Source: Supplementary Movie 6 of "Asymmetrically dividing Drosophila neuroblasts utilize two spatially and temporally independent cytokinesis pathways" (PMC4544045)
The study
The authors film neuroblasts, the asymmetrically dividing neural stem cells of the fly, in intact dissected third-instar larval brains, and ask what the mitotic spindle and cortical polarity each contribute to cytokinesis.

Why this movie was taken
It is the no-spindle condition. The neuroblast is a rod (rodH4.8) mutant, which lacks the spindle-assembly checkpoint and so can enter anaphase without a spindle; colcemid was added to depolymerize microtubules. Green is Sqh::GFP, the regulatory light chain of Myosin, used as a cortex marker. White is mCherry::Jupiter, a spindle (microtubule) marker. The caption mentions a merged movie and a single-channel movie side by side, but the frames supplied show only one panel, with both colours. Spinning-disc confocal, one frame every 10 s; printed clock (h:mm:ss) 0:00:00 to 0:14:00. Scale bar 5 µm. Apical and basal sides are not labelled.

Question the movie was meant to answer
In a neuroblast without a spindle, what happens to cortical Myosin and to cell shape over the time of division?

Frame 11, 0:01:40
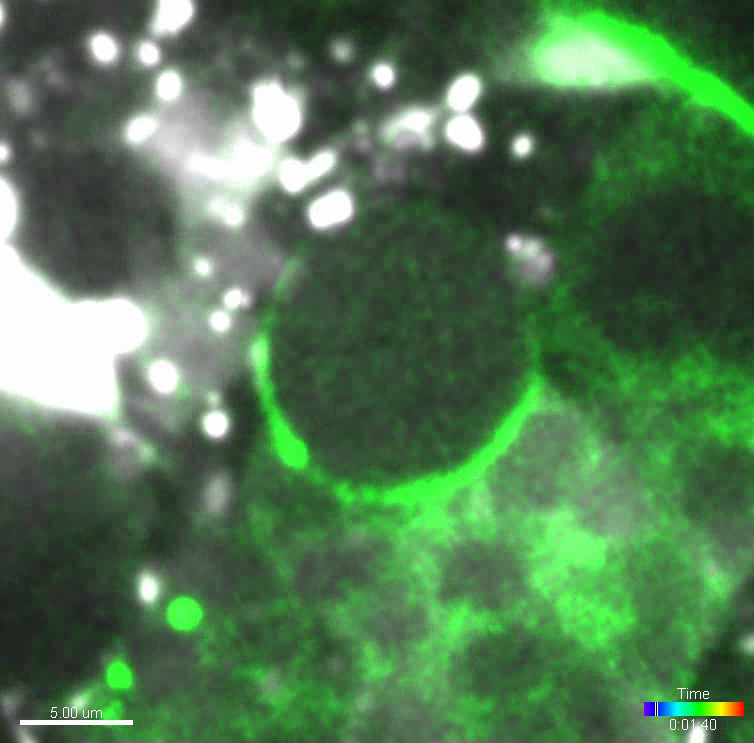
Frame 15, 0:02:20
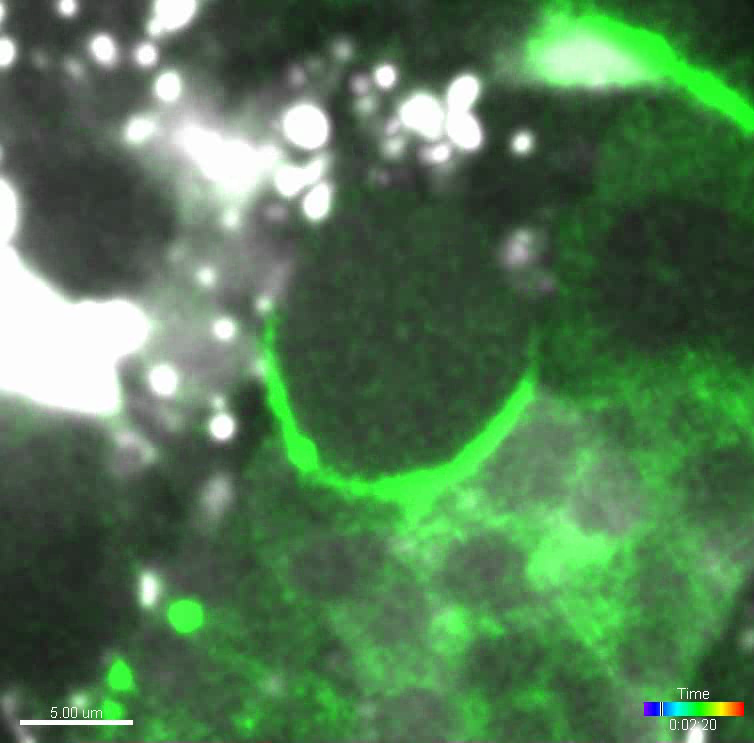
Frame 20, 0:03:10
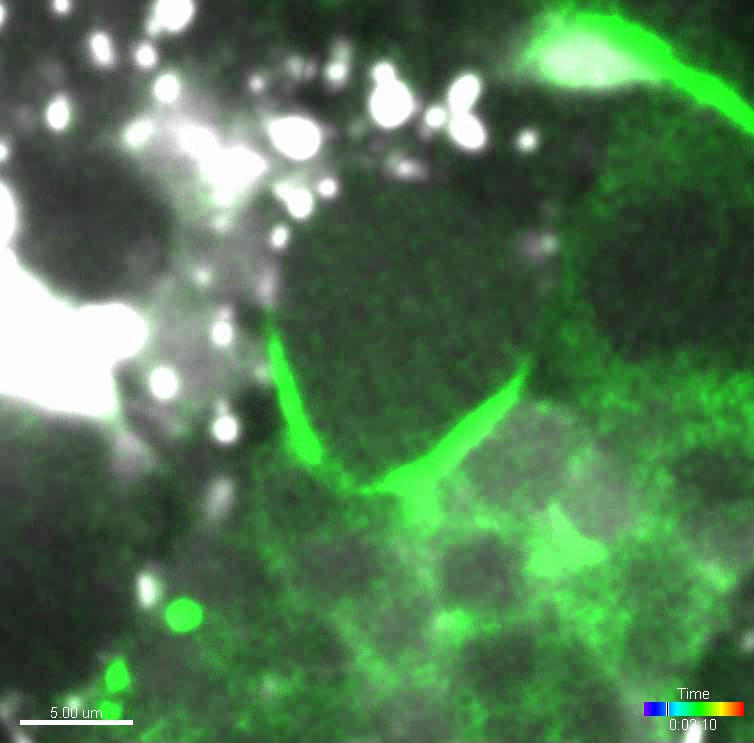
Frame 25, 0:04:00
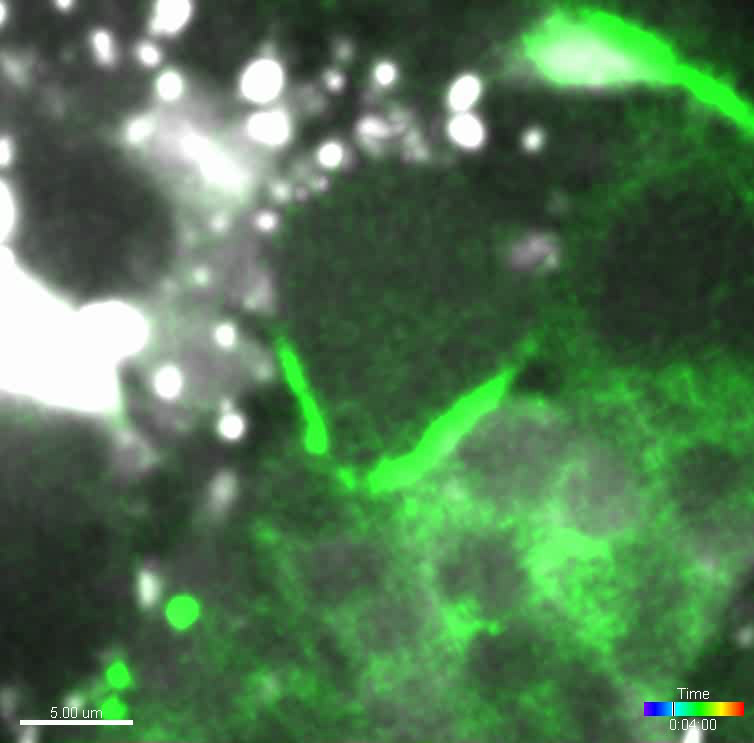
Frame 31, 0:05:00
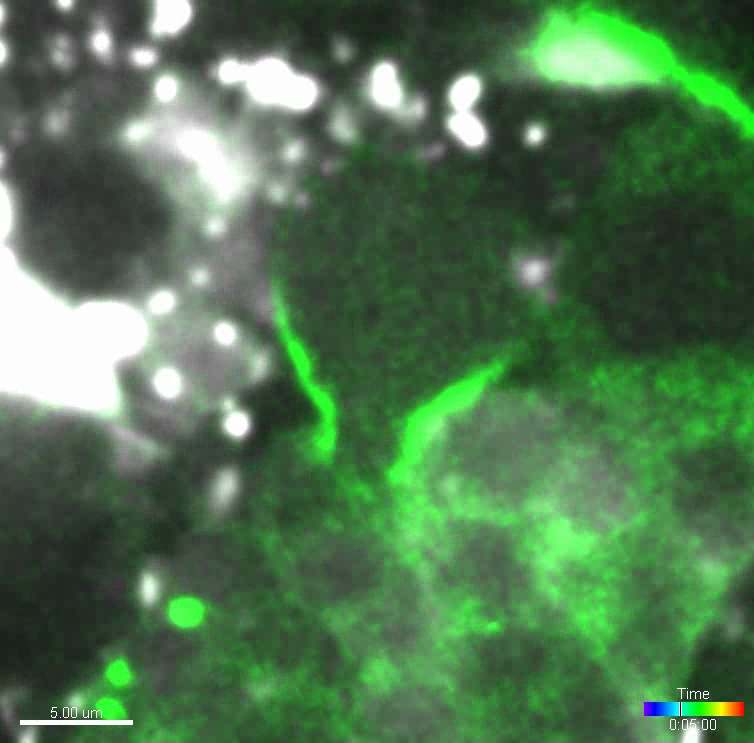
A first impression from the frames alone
Basal pole loses Myosin late and haltingly with no spindle, then bulges. Seen: the cap is continuous at 0:02:20, thin at 0:03:10, continuous again at 0:03:30, broken at 0:04:00 and nearly gone by 0:05:00, when the base moves outward. The background asks what the spindle contributes. Earlier work cited in the notes (PMC5680339) already reports delayed basal clearing in this condition, so the delay itself is not new. The reversal at 0:03:30 and the outward movement are less expected. Inference: there may be a weak, spindle-independent basal release signal competing with recruitment, or the cortex between two contracting arms may be stretched until it yields. Outward movement after the break favours softening but does not separate these two.

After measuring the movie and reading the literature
Late basal Myosin loss is known; reversal unproven
In the one fly neural stem cell filmed dividing without a spindle, Myosin leaves the bottom of the cell about three minutes after the top, as already published; the apparent pause in that loss is no larger than ordinary flicker, and the later outward 'bulge' is at first a return of the pulled-in base to where it began.

Limits first: there is one no-spindle cell, one shown plane, no membrane marker and saturated Myosin arms. The cause of the basal loss therefore cannot be tested, and a second no-spindle cell was not available.

A neuroblast normally clears Myosin from its apical pole and then, about a minute later, from its basal pole. In this cell, without a spindle, the apical signal falls from about frame 4 and the basal signal from frames 18-19, with a terminal fall from frame 25: a delay of 150-210 s. Later work measured 173 +/- 33 s in 13 such cells, and the source paper states the delay in its Discussion. Its Fig. 6a appears to show this cell.

The reversal is not secure. A fixed window rises about 25% over frames 20-24, and the mean of the strand's central half rises too when the ends of the two arms are followed, from 110 to 135. That counts in favour of a refill, and against arm sliding as the whole answer. But the weakest point does not recover, the summed strand signal falls from frame 21 to 24 as the arms approach, and 76 of 260 comparable windows of late lateral cortex rise by as much. The strand was already thin beside the compact spot at frames 10-11. The window spans six or seven camera pixels. A brief refill is possible, at about 8-10%.

The outward move is real. The base is first pulled inward by 1.0-1.5 µm, depending on the measure, and is back at its starting line by about frame 37; an overshoot of at most about 1 µm comes later, as the furrow regresses. Basal retraction is published for this condition. In the one measurable aurB RNAi cell, the base also clears late and moves out by nearly 4 µm while its signal falls, before any break and without reversal during the fall. A small 3-frame rise does occur in its faint tail.

Stretching is still open. From frame 24 to 32 the strand lengthens from 2.0 to 4.7 µm while its summed signal stays level or rises, which is what stretching predicts. Because the strand's ends are set by brightness rather than by marked material, fading arms would look the same. Loss of focus is not excluded either.

Overall: the delay and the retraction are known, the pause is within ordinary fluctuation in one cell, and the mechanism cannot be told from this movie.

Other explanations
1. True brief Myosin refill (about 10%). FOR: smooth fixed-window rise; central-half mean 110 to 135 over f20-23; published laser cuts show Myosin can return and spread over the basal cortex without a spindle. AGAINST: minimum unchanged; summed strand signal falls f21-24; 29% of null windows rise as much; arms approach (end-to-end 3.0 to 1.9 µm, f21-24), which could concentrate the same Myosin.
2. Strand stretched between the arms during the terminal loss (open, about 25% as a main contributor to the thinning; separate question from the reversal). FOR: distance between arm ends grows 1.9 to 3.4 µm and arc length 2.0 to 4.7 µm over f24-32, while summed strand signal stays level or rises (274 to 343 at f31, 432 at f32). This is the pattern the first reader named as refuting release. AGAINST: arm ends are set by a brightness threshold, not by material points, so fading arms would lengthen the strand in the same way; the sum is peak times length, uncorrected for neighbouring tissue. An earlier argument from constant arc length in a fixed window is withdrawn, because that length is fixed by the window.
3. Strand left the plane (about 10%). FOR: single shown plane, interior haze f25-35. AGAINST: strand width does not broaden consistently (0.36-0.67 µm, noisy). Not excluded, notably for single-frame dips such as f32.
4. Spindle-independent release signal: cannot be tested here.

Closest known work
Nearest: PMC5680339 (opened in passages and a 12,000-character block). Same condition and marker: apical-to-basal interval 173 +/- 33 s (n=13) against 66 +/- 13 s (n=9) in wild type; basal growth reduced 'also due to a retraction of the cortex'; cortical Myosin returns after laser cutting without a spindle and spreads basally. Left as new: only an unproven pause in one cell, and the return of the base after its Myosin falls, not found in the passages read. PMC4544045 (source, opened): delay stated. PMC10238489 and PMC5569077 (opened in passages): Myosin flows from ring to poles at mid-cytokinesis in cells with spindles, with blebs and polar flashes in altered Pbl cells; a later stage. PMC7401816 (search abstract only, not opened): dynein removes polar Myosin in C. elegans.

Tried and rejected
Arm sliding as the full explanation of the fixed-window rise: weakened, because the central-half mean also rises between arm ends. Constant arc length as evidence against stretching: withdrawn, since the window fixes it. Path tracing after f32 short-cuts across the open neck and was not used. Correlation shifts of up to 12 px at f61-79 were treated as registration slips. Neck width and automatic apical edge jumped between structures and were discarded. Wild-type basal intensity is mixed with neighbours, so no control delay was taken from it. Dim null windows (means 36-51) can inflate fractional rises; the brighter ones (means 107-114) give 19-27%.

